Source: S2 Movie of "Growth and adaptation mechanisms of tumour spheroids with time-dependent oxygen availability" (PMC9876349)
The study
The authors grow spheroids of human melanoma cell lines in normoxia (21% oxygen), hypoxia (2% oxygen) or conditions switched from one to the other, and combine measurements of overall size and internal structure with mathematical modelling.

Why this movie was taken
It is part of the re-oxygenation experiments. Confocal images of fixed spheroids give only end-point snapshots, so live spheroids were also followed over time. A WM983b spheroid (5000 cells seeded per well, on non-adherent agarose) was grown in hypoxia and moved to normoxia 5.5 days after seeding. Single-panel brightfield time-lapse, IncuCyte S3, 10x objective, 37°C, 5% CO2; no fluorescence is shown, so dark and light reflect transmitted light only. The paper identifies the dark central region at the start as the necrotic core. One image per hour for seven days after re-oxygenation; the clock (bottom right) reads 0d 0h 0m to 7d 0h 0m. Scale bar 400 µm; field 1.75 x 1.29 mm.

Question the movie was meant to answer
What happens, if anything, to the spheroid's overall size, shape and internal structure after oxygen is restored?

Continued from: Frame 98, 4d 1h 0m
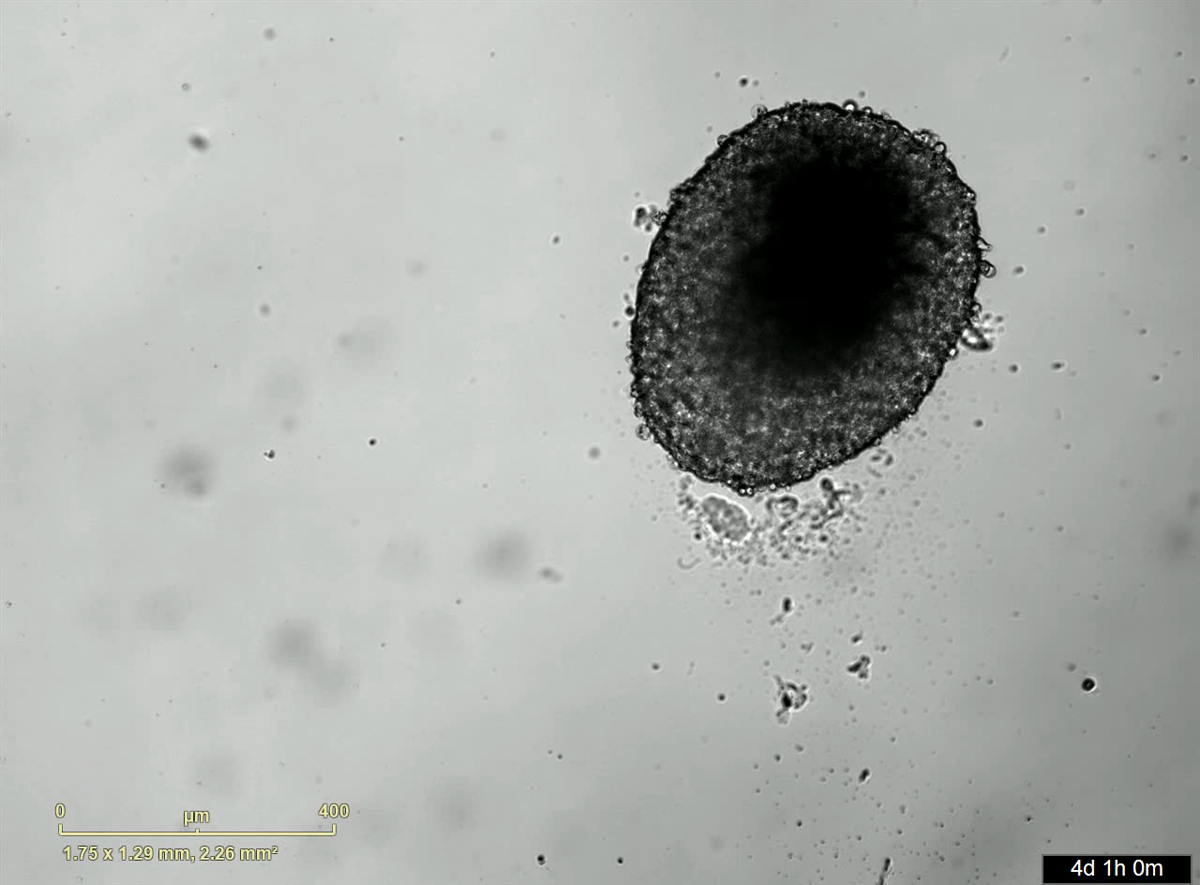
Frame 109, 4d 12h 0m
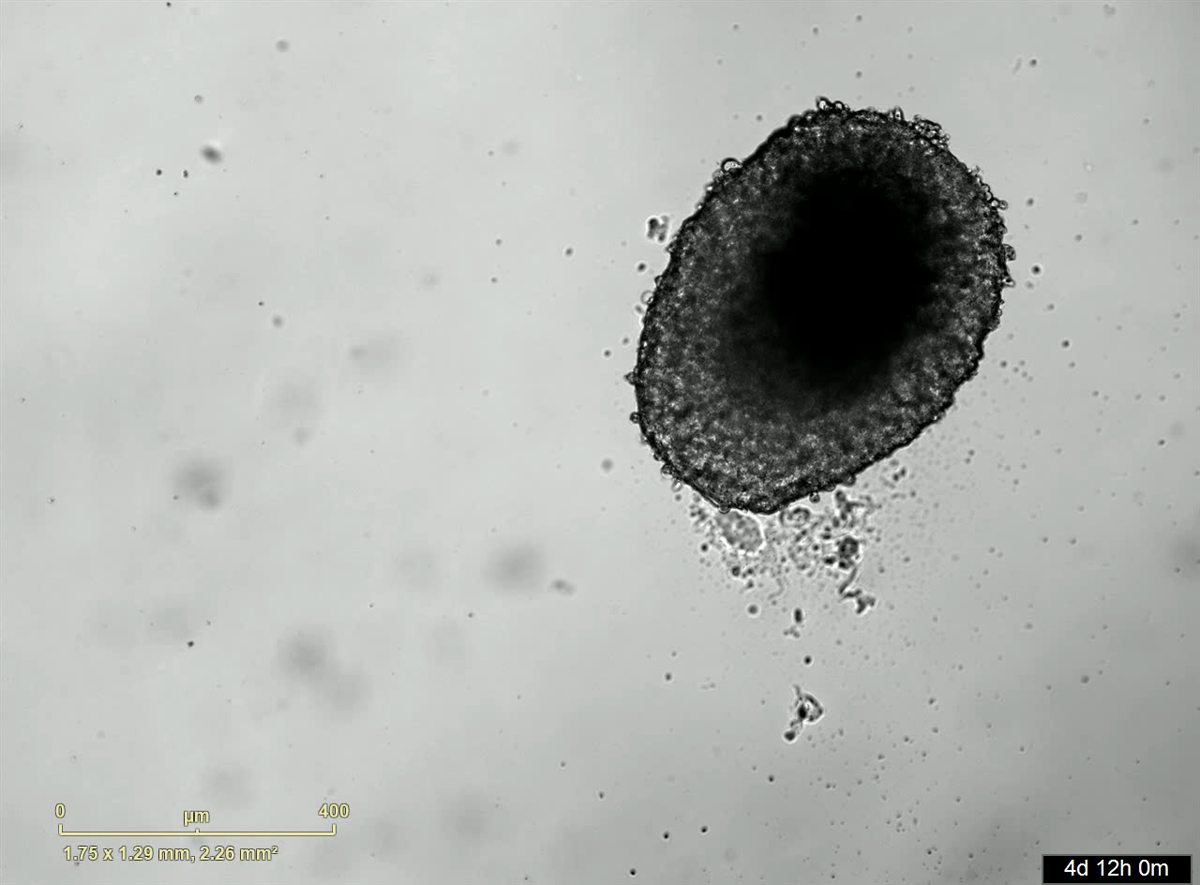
The spheroid keeps gaining tissue, but more slowly, as its re-oxygenated cells probably still divide faster than they are lost. It measures about 475 by 650 µm, roughly 6% more projected area in 11 hours, nearly all of it in length. It rocked back and forth by 20–30° and ended near its starting orientation, so the comparison is fairer than most.

The opaque region is still about 255 by 350 µm but lies deeper: roughly 85 µm of lighter tissue now covers its nearest end, against about 220 µm opposite. The outer border of the dark material stays at about the same distance from the spheroid's centre while the surface moves outward beyond it, so new tissue is probably burying the old core. Its outer end has also become mottled, which could mean breakdown of old dead material or living cells spreading over it; a slight tilt could add to either.

The outline is less smoothly oval, with one flattened flank and small rounded cells bulging along much of the surface. Local differences in division, adhesion or shedding could cause this. The surface remains closed, with no visible release from the core.

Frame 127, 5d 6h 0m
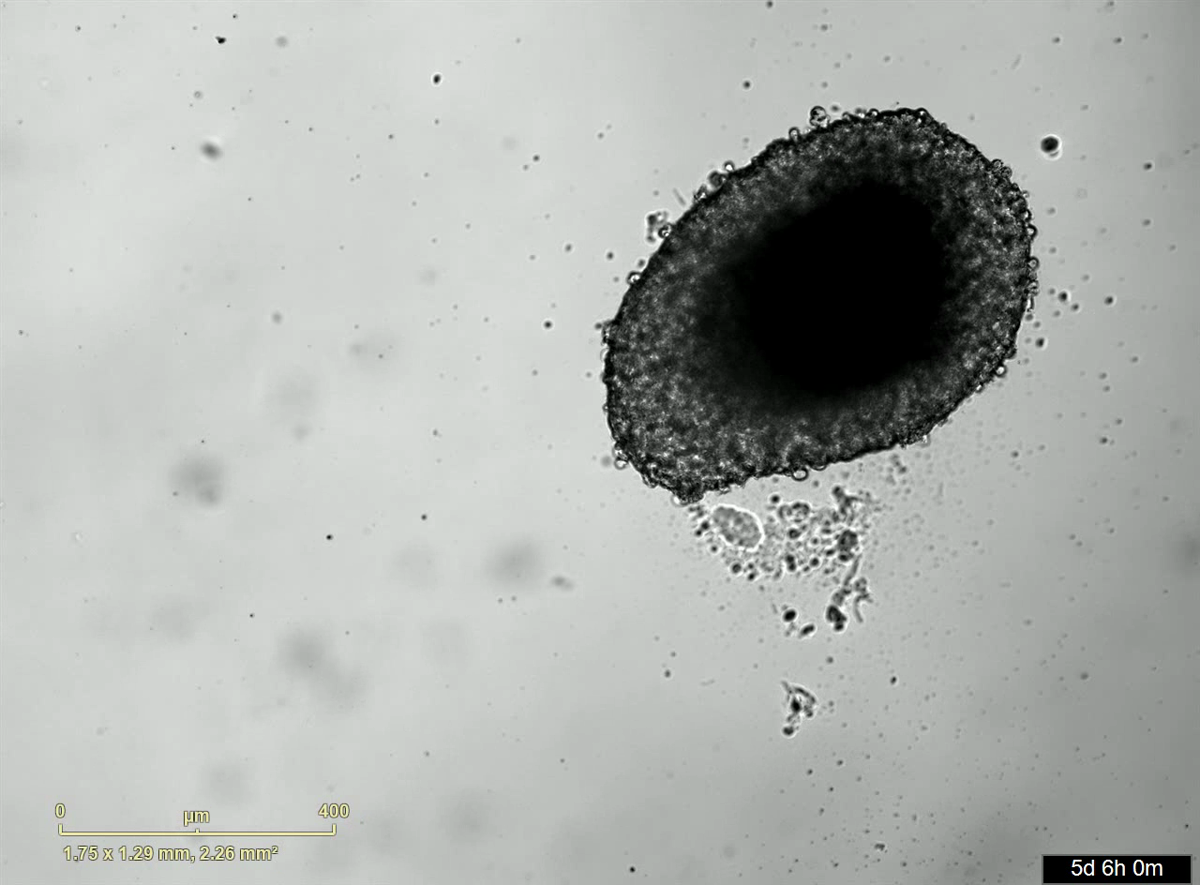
The re-oxygenated spheroid keeps enlarging, probably through continued net cell production, and becomes more elongated. It measures about 480 by 705 µm, roughly 9% more projected area in 18 hours, nearly all of it in length. It first turned by about 15–20°, then swung back past its starting orientation, so some apparent lengthening may come from rolling. The flattened flank turned with the body, suggesting a persistent asymmetry in its shape, perhaps from locally uneven growth or adhesion.

The opaque region has grown faster than the outline, to about 300 by 385 µm, roughly 30% more area, and is less eccentric. About 95 µm of lighter tissue lies along the flanks, with about 120 µm at the end nearest the old core and 200 µm at the far end. The body has not widened, so its depth has perhaps not changed much either. Cells again dying as demand outgrows diffusion becomes more plausible, but depth is unseen and brightfield cannot show death.

Rounded cells still bulge from an unbroken surface. Small clumps drifted in and joined the stationary debris, supporting collection in a low spot rather than core release.

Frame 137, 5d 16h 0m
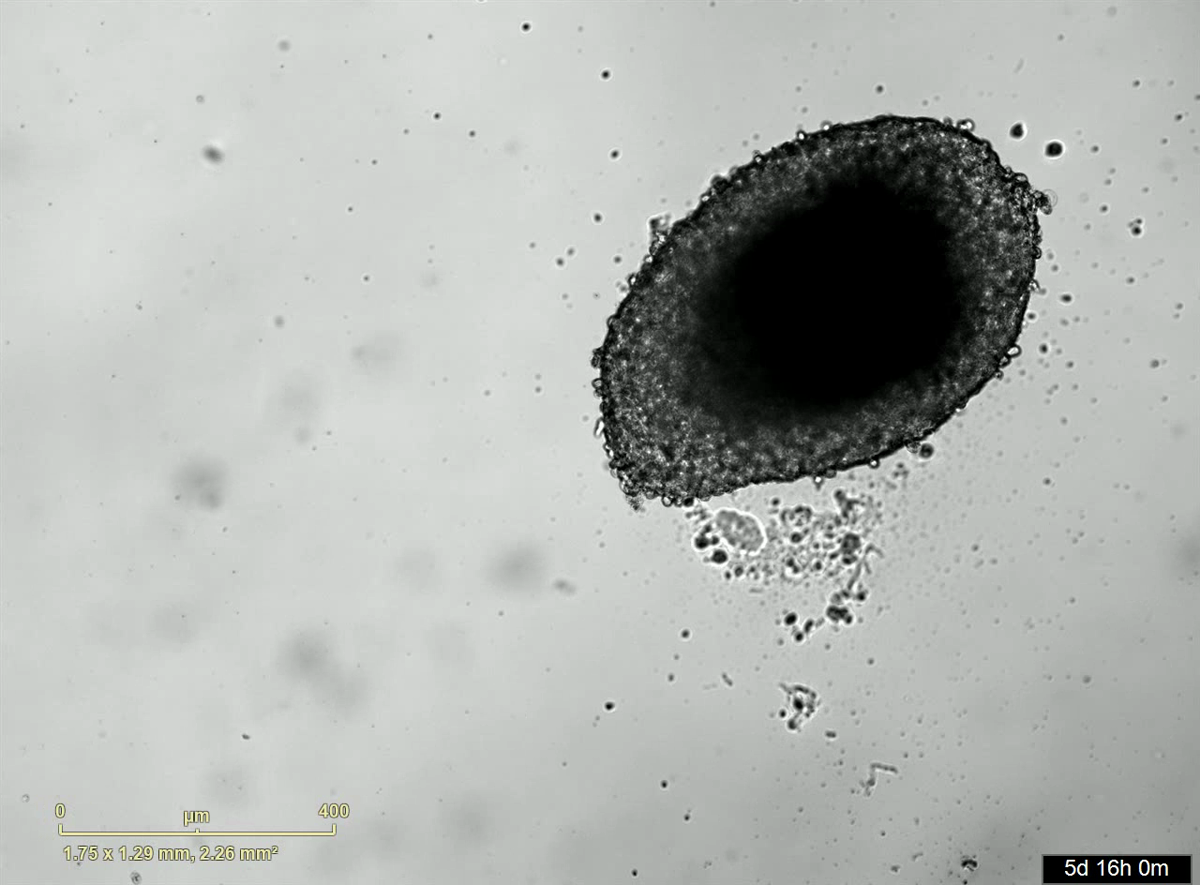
The spheroid grows only slightly over these ten hours. Net cell production probably continues, but a gain of about 3% in projected area is close to what rolling and measurement error could produce. It now measures about 480 by 735 µm. The body rocks: its long axis flattens by roughly 20° in the first hour and returns in the next, steepens by about 10° over the following hours, then comes back to where it began. The flattened flank survives this rocking, so it probably belongs to the cell mass and is not just a viewing effect. The corner at its end becomes ragged, with small loose-looking cells, so cells there may be less firmly held.

The opaque region is about 320 by 405 µm, roughly 12% larger in area and still blurred at its edge toward the far end. About 90–95 µm of lighter tissue covers the flanks, with roughly 200 µm at the far end. It again grows more than the outline, which leans toward renewed cell death inside without proving it.

Rounded cells bulge in clusters on the side opposite the corner, consistent with local division or loosening. The surface remains closed, with no visible release from the core.

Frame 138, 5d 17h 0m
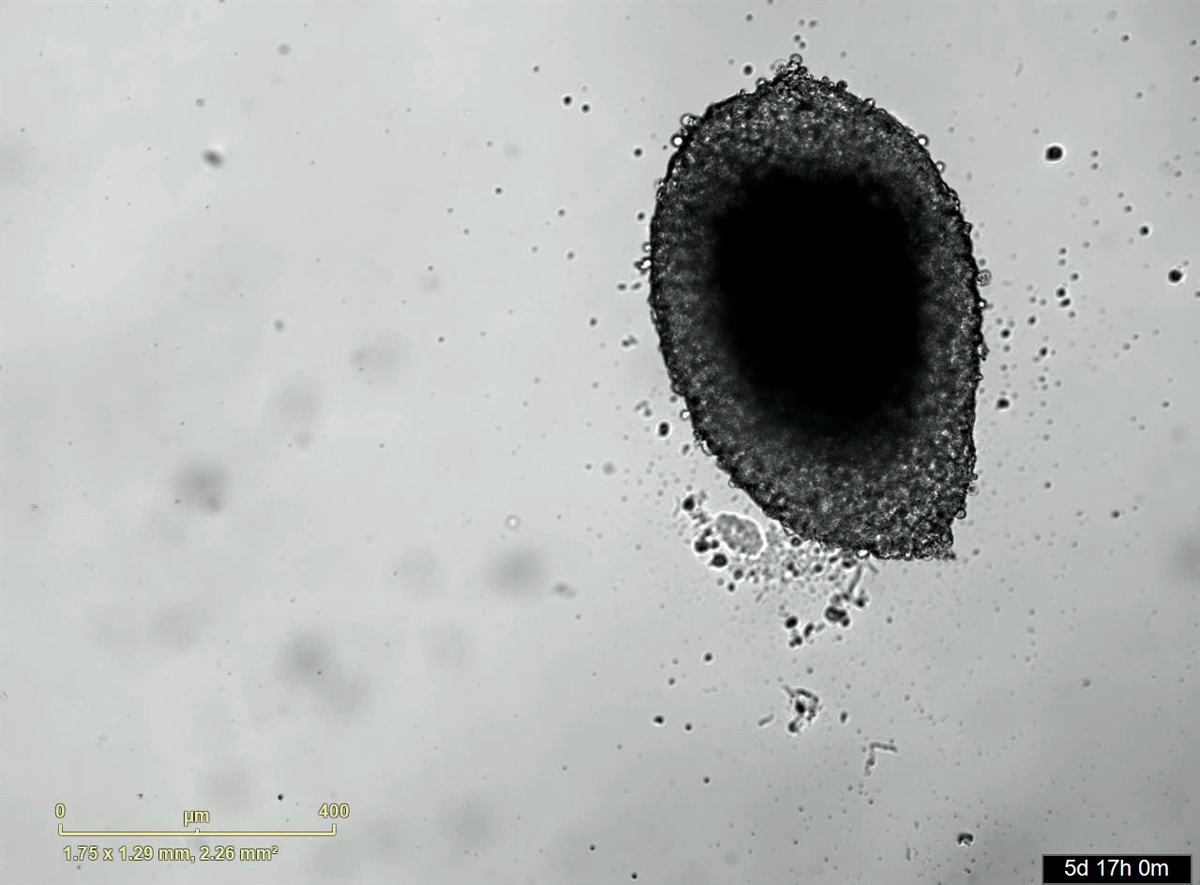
The spheroid swings as one body within a single hour, by about 65–75°, with no measurable growth. The ragged corner, the straight flank and the tuft of rounded cells at the opposite end all turn by a similar amount in the same direction, so the cells stay firmly joined to one another. Active rearrangement would be unlikely to carry the whole shape round so fast; medium currents or a shift in balance on the non-adherent agarose are more likely causes.

The cell mass now measures about 485 by 735 µm, with projected area essentially unchanged. The turn is therefore mostly in the plane of view, which supports the elongated form being real. The opaque region, about 315 by 420 µm, turns with it and is not clearly changed; about 80–95 µm of lighter tissue still covers the flanks.

The end of the spheroid beside the corner overlies the edge of the debris patch, which stays in place, while the corner itself lies over agarose that was bare an hour before. The surface remains closed, with no visible core release.

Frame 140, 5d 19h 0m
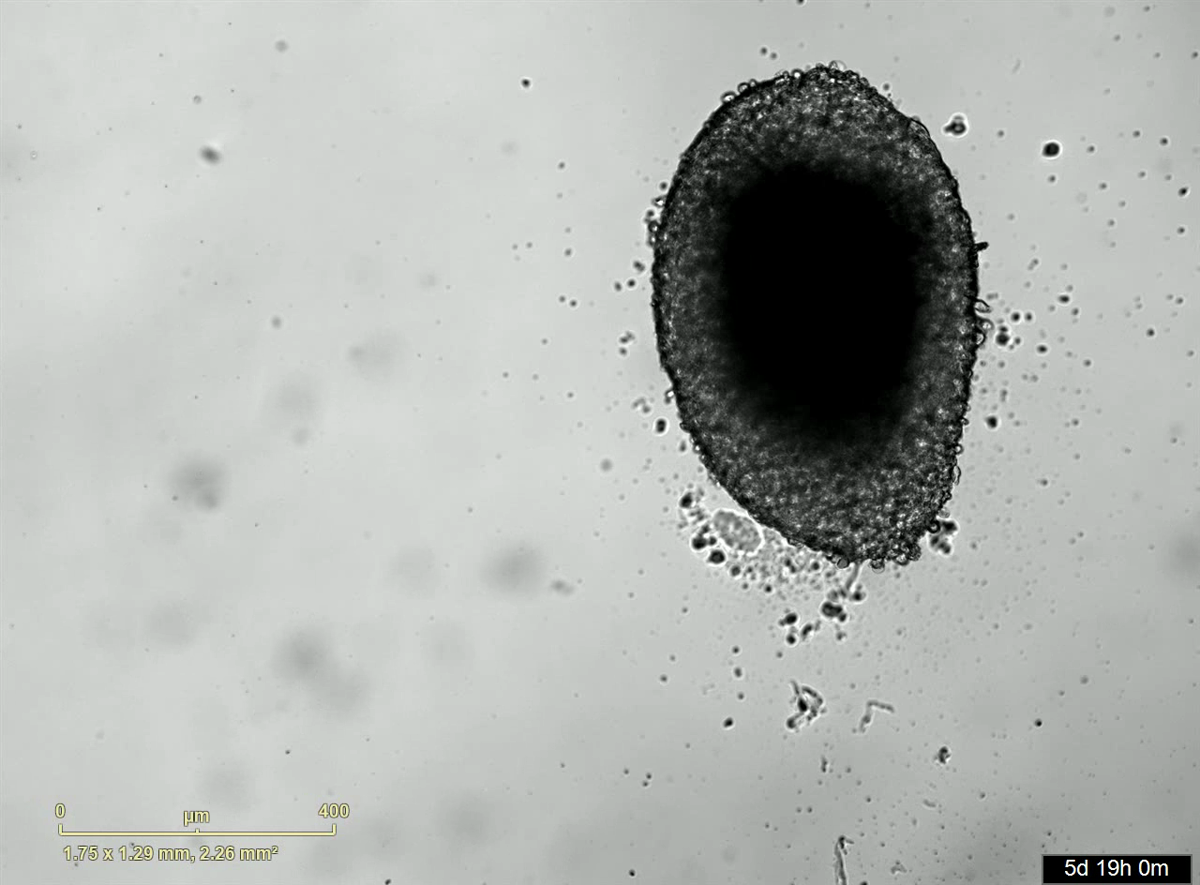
The spheroid shows no measurable growth over these two hours, but the cell mass is probably rolling about its long axis as well as rocking. It first turns by roughly 5–10°, then swings back past its start by a similar amount. By the end it measures about 485 by 715 µm, with projected area unchanged.

The ragged corner blunts in the first hour and is rounded off in the second, while the tuft of rounded cells at the opposite end flattens and other cells bulge from one flank. So many surface changes at once fit a different face turning into view better than rapid remodelling. The elongated form persists.

A small clump emerges beside the blunting corner after one hour and lies free next to the spheroid after two. The agarose there was bare before the corner swung over it, so the clump was probably shed from the corner or dragged there by it. It is a cluster of a few bodies, far too small to be the core. Another clump near the opposite shoulder may have been shed, uncovered or carried in. The opaque region, about 315 by 425 µm, is not clearly changed and remains enclosed.

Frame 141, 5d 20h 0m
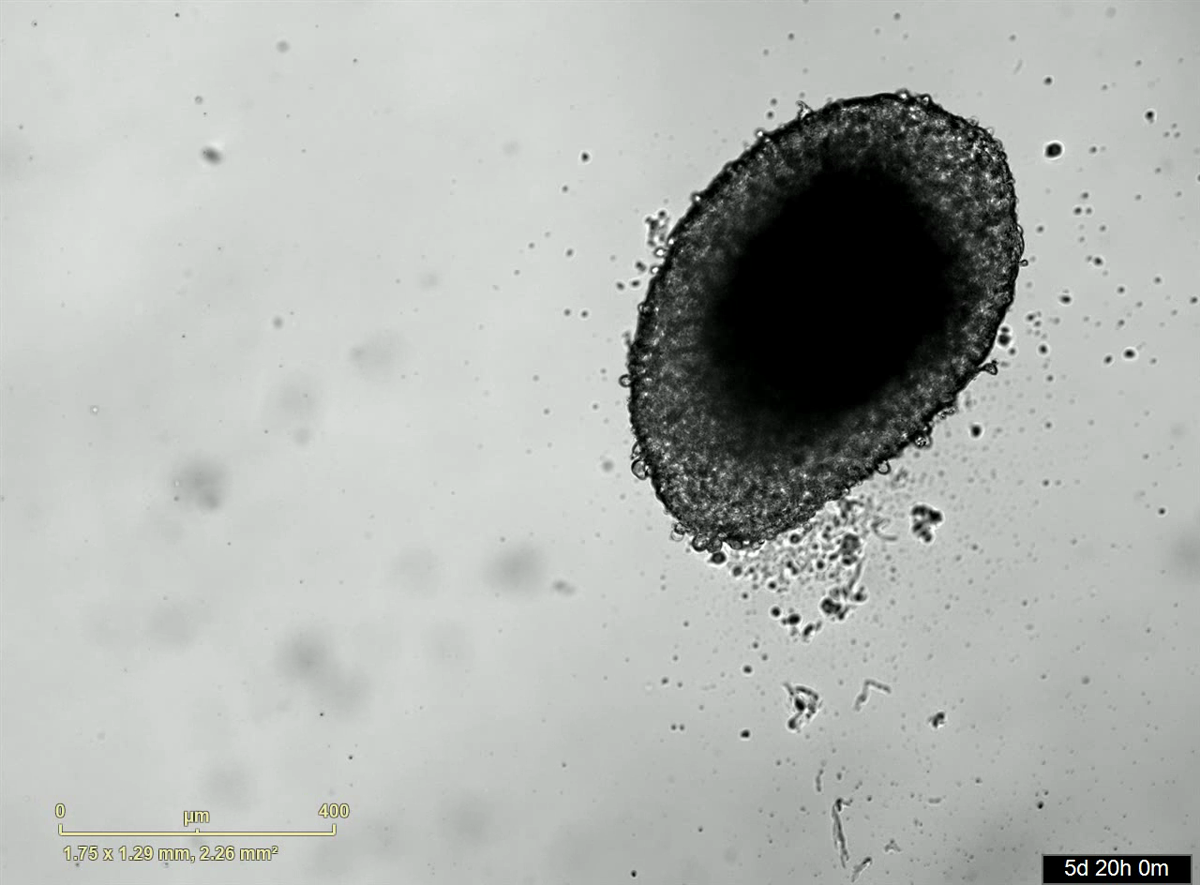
The spheroid swings back as one body within the hour, by roughly 40–45°, with no clear evidence of new growth. Protruding cells and a straight stretch of one flank appear to travel round with it, so firm cell–cell adhesion holds the mass together while it slides or rolls on the agarose. It measures about 485 by 735 µm. The few percent gain in projected area in a single hour is better explained by changing view than by a burst of division. One end has become blunter, again suggesting some roll.

The opaque region, about 320 by 420 µm, turns with the body and is not clearly changed. About 75–100 µm of lighter tissue covers the flanks, with roughly 180 µm at the deeper end.

The clump beside the former corner stays almost in place as the spheroid moves away, so it was no longer firmly attached. A pale patch in the debris is now covered, and no core release is visible.

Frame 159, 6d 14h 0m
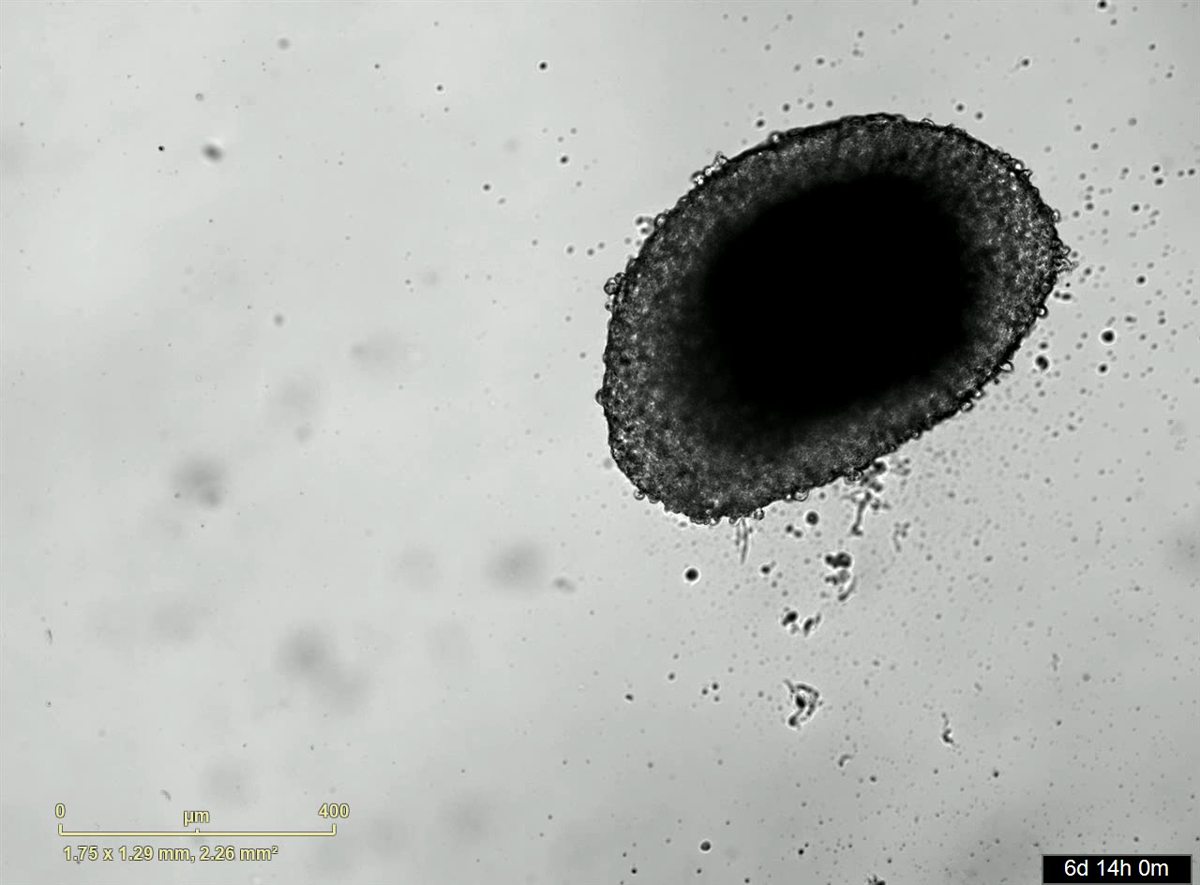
The spheroid is still growing, but slowly: projected area rises about 6% over these 18 hours, at roughly a quarter of the hourly rate seen around 4d. It measures about 505 by 740 µm, a little wider than before. Cell loss or arrest probably offsets more of the division as nutrient and oxygen demand rises, although growth in depth would be hidden in this view.

The cohesive mass held its orientation for about nine hours, steepened by roughly 10–15°, and in the last few hours swung back about 30°, carrying the core and straight flank with it. That flank's persistence favours a real asymmetry.

The opaque region is clearly larger, about 345 by 470 µm and nearly a fifth greater in area, with 75–85 µm of lighter tissue on the flanks and about 155 µm at the deeper end. Its expansion ahead of the outline makes renewed necrosis more plausible, but rolling onto a thicker profile could contribute. Small rounded cells stud an unbroken surface. Strand-like fragments drifted in toward the spheroid, so nearby debris is not evidence of core release.

